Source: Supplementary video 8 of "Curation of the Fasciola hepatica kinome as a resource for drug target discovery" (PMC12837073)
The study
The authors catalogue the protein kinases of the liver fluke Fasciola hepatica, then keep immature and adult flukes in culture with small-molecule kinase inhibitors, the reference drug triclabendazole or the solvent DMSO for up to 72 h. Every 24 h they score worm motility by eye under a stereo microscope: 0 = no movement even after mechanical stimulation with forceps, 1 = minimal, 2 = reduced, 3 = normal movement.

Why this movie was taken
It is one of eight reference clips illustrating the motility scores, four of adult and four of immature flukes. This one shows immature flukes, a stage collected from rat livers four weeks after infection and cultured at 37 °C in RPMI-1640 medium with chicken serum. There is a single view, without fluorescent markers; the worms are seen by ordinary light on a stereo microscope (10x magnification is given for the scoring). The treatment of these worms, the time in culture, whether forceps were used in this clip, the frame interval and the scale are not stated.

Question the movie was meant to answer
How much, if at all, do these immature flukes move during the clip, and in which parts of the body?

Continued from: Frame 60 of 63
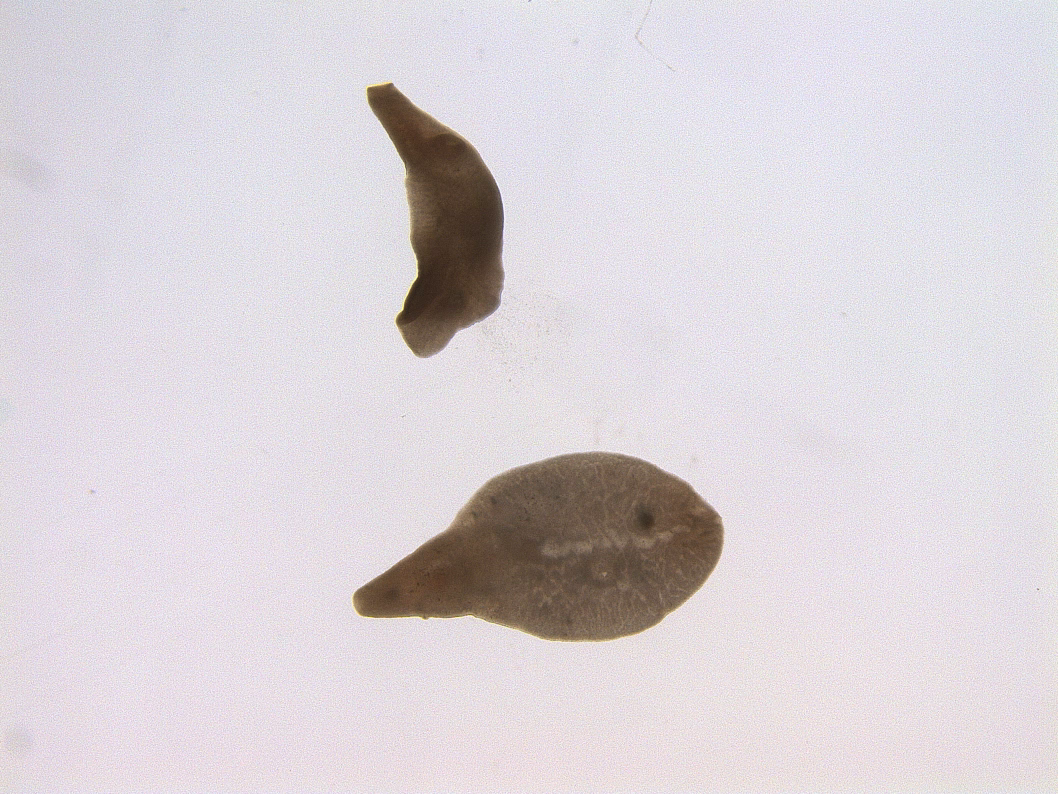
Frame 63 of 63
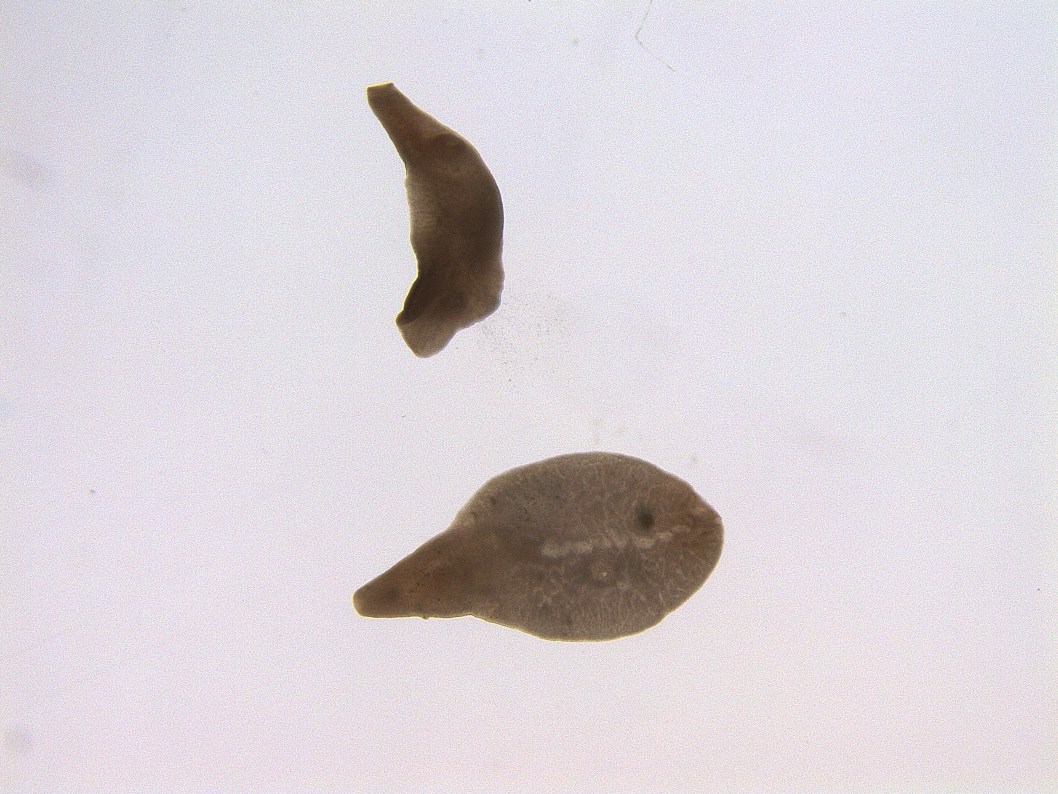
Neither fluke moves visibly over these last three frames, one of which nearly repeats the image before it, so the clip ends with both animals in essentially the postures they started in: the lower worm flat and spread, the upper worm bent with its hind margin folded. Measured against the first frame, the upper worm's hind tip has crept toward its body by about 0.4% of body length, and the lower worm has turned by about a fifth of a degree while its rear moved forward by about 0.2%. The creep is even, without starts or stops, so it looks more like passive settling than muscle work, though a very slow change of tone cannot be excluded.

The answer to the clip's question is therefore no visible spontaneous movement in any body region of either worm. The body-wall muscle gives no contraction that can be seen, and the cones never probe. This fits score 0, probably what the clip illustrates, but no forceps appear, so score 1 is not formally excluded. Whether nerve drive, muscle contraction, energy supply or the whole animal has failed, and whether an inhibitor caused it, cannot be read from motility alone.

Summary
Flukes move by working circular, longitudinal and diagonal body-wall muscle against fluid-rich parenchyma, under the control of cerebral ganglia and nerve cords; the anterior cone and suckers normally lead probing. In this clip neither immature fluke shows such activity. At frame 1 one worm lies flat and spread, while the other is bent with a folded hind margin. Both hold these postures to frame 63. Cone tips, lateral margins and the flat worm's dark spot and midline streak show no contraction that starts and relaxes.

Time does pass: free particles in the medium drift, the fastest by about 5% of the flat worm's length, and the granules beside the bent worm's rear spread slowly outward by roughly 1%. The bodies themselves creep only by amounts too small to see: the bent worm's hind tip moves toward its body by about 0.4% of its length, and the flat worm turns by about a fifth of a degree. This creep is even, so passive settling probably explains it. Both worms keep intact-looking outlines, but real elapsed time is unknown.

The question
These flukes show no visible spontaneous movement in any body region: not the cone, oral or probable ventral sucker region, lateral margins, internal tissue or hind end. All 63 frames show this, although about nine of them nearly repeat the frame before. Drifting particles show that the clip is not simply one repeated still image. Other clips of the set show what was missing: normally motile immature flukes stretch and bend their cones and bodies, and the immature pair at score 1 still moves at the anterior end, which the same measurement detects there but not here.

The movie answers the spontaneous-movement question clearly, but the motility score only partly. The stillness fits score 0, the one score not named in the captions of the other immature clips, yet no forceps appear, so score 1 cannot be excluded from this clip alone. In an earlier study with the same kind of scale, flukes that did not move even when touched with forceps were considered dead (PMC7779637). In newly excysted juveniles, however, several compounds stopped movement while most worms stayed alive by viability staining (PMC13722327). Sucker twitches too small to resolve and the cause of immobility therefore remain open.

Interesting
First, the granules lie beside the bent worm's rear and slowly spread, without becoming more numerous. They could be excretory or gut material, shed tegument, or unrelated debris; gentle flow probably explains the spreading, because distant particles also drift, though not all in one direction. Confidence is high for drift and low for origin. Tegument staining and electron microscopy would test the origin.

Second, the two immobile worms hold different postures. The bend could reflect sustained longitudinal muscle contraction, and the flat body relaxation, or both could be passive shapes. The slight steady creep could be settling or very slow loss or gain of tone. Confidence is low. Touch or electrical stimulation, a muscle relaxant, and ATP or viability assays could separate tone, paralysis and death.

Third, the flat worm has one compact dark spot near its midline streak, and the bent worm has a fainter rounded dark area in its hind body, where folded tissue also overlaps. These could be retained gut contents, pigment or a developing organ; the flat worm's spot stays in place within the tissue, which shows only that visible transport is absent. Confidence in its identity is low. Histology, or feeding a tracer before treatment and imaging its passage, would help.

